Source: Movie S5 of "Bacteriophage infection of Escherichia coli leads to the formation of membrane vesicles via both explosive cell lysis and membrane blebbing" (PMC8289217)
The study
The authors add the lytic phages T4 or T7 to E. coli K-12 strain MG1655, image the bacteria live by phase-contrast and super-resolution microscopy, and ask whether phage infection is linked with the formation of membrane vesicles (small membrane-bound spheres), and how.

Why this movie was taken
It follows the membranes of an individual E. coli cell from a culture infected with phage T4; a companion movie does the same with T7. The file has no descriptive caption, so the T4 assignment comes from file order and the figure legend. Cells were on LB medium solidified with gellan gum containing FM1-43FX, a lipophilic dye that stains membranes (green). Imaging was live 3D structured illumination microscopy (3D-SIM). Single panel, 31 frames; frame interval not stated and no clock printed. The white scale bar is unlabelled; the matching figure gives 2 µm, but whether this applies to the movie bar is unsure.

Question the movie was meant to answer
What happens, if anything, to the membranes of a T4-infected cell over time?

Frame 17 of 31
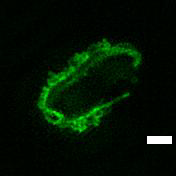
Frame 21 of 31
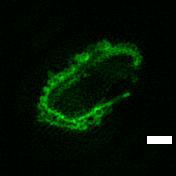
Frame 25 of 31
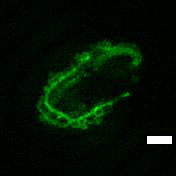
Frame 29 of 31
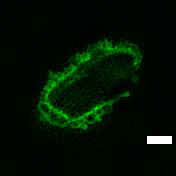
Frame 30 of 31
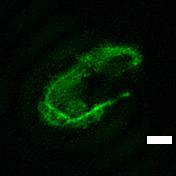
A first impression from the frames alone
After the burst, a smooth inner line stays near the old cell outline while the outer layer expands beyond it and breaks into compartments. Seen: the single FM1-43FX line becomes two. By frames 22-29 the inner line is smooth and, at the surviving pole, lies close to where the intact envelope was in frame 1. The outer layer bulges clearly beyond that outline and is subdivided. Known: FM1-43FX stains both membranes, and the wall holds cell shape. Inference: residual peptidoglycan may keep one membrane in place while the other, probably outer membrane, is freed with excess area and vesiculates. This would be layer-selective vesiculation rather than random shredding of the whole envelope, and it predicts vesicles dominated by one membrane. Layer identities are not shown.

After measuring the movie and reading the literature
Burst bacterium's envelope becomes a compartmented double border
In one bacterium burst by a phage, the single membrane outline becomes two lines with bubble-like compartments between them, but at the surviving end the inner line is a newly formed straight bridge well inside the old outline, so the movie does not show that the cell wall holds one membrane layer in place.

This report concerns one T4-infected E. coli cell (1 of 1). Which line is which membrane, and where the wall lies, cannot be tested with one dye and one plane.

The cell bursts near one pole at about frame 10. The first reader saw its envelope become two lines, with a smooth inner line staying near the old outline and an outer layer breaking into compartments, and proposed that leftover wall holds one membrane while the outer membrane vesiculates.

The double border is real. No position round the intact outline had two peaks before the burst; about a quarter did in frames 16-29. On both flanks the outer edge moved to 10-12 px beyond the old line, roughly 0.4 um by the Fig. 3c scale.

The positional claim fails at the lower pole, the curved place where it can best be tested. There the inner line is 9-12 px inside the old outline and the outer wall stays near it. The inner line departs from the outline by 6-8 px RMS but fits a straight chord within about 0.5 px from frame 21. It is also new: its place was nearly empty in frames 9-12, filled over frames 13-15 and was continuous from frame 22.

Elsewhere the evidence is mixed. On the lower flank the line ends within 1-2 px of the old outline, but it vanished from there at frame 12 and came back, and the old outline there is almost straight, so agreement is weak evidence for a wall template. On the upper-left flank the bright layer is displaced outward, yet a dim band lies only 2-3 px inside the old outline. That favours the reader, unless it is out-of-focus membrane, since it brightens in hazy frames.

In-place folding, with compartment faces later forming the inner line, best fits the pole sequence; the joining is inferred. Brightness does not decide: the inner line matches the whole pre-burst envelope, but lysis exposes new faces, and in unlysed S7 the line under blebs is undimmed.

The other SIM burst opened, S6 with T7, lacks this border. The paper reports vesicles from fragments and IM/OM separation before lysis in S6, and could not assign layers; Fig. 3c stops at 26 s, and Fig. 5 shows single- and multi-layer vesicles. Mostly single-layer, outer-membrane-derived vesicles after explosive lysis are already reported in Stenotrophomonas, and curling fragments in Pseudomonas. What is left is a geometric detail in one cell.

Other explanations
1. Reader's model, wall-held inner membrane with freed, vesiculating outer membrane (about 27%). For: the dim near-outline band on the upper-left flank; late agreement on the lower flank; similar arcs over a smooth line in unlysed S7; IM/OM separation before lysis noted by the authors in S6. Against: at the curved lower pole the inner line is 9-12 px off and newly formed; the lower-flank old outline is itself nearly straight (0.32 px RMS), so agreement there cannot tell a wall template from a straight chord; the flank line was lost and re-formed. A relaxed or collapsed wall carrying one membrane is not excluded.
2. Opposite assignment at the pole: inner membrane retracts while OM plus wall stay at the old outline (about 13%). For: outer wall at 0 to +2 px there. Against: on the flanks the outer layer moves out by 10 px or more; the inner line is brighter than the outer.
3. One folded or sloping sheet cut twice by the section, or a reconstruction artefact (about 10%). For: haze and focus jumps, one plane; the dim upper-left band brightens with haze. Against: closed compartments persist through frames 16-29.

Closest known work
Nearest for the cell: PMC8289217 (source, opened): vesiculation of this cell after the burst; no late double border or position measurement.
Nearest for the mechanism: PMC13393414 (opened, passages): S. maltophilia with separate membrane tags and cryo-EM; explosive lysis gives mostly single-layer OM-derived vesicles and fewer double-layer ones. This already reports the layer bias the reader predicts, in another species, without this border geometry.
PMC4834629 (opened, passages): P. aeruginosa, FM1-43FX fast SIM; free fragments curl and self-anneal into MVs; no compartmented border in the passages read.
PMC8529241 (opened, passages): Shewanella phage lysis gives single- and double-layer MVs.
PMC10865782 (opened, passages): lambda lysis leaves rod-shaped ghosts and vesicles; IM retraction near holin rafts before lysis.
PMC8958291 (opened, passages): Paracoccus MVs from lysed cells, with inner-membrane proteins.
PMC5295617 (abstract only): spanins thought to fuse IM and OM.
Left as new: only the late geometry in one cell, a row of compartments closed on the inside by a new straight line at the pole.

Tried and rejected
Drift: rejected (pre-burst offset within 2 px). Saturation: few pixels at 250 or more after frame 7. Focus flicker as cause of the double border: unlikely, it persists frames 16-29; for the dim upper-left band focus remains a live explanation. Intensity as a test of delamination: inconclusive (S7 arcs about 0.4 of the line by peak or summed signal, line undimmed). Thresholded width to time the doubling: discarded, contaminated at the cap. Threshold contour of frame 1 was biased inward, so replaced by the frame 1-7 ridge. Corrected from my first draft: I had called the upper-left line 'outside' only; my ridge trace followed the bright line and missed the dim near-outline band, found in checks.

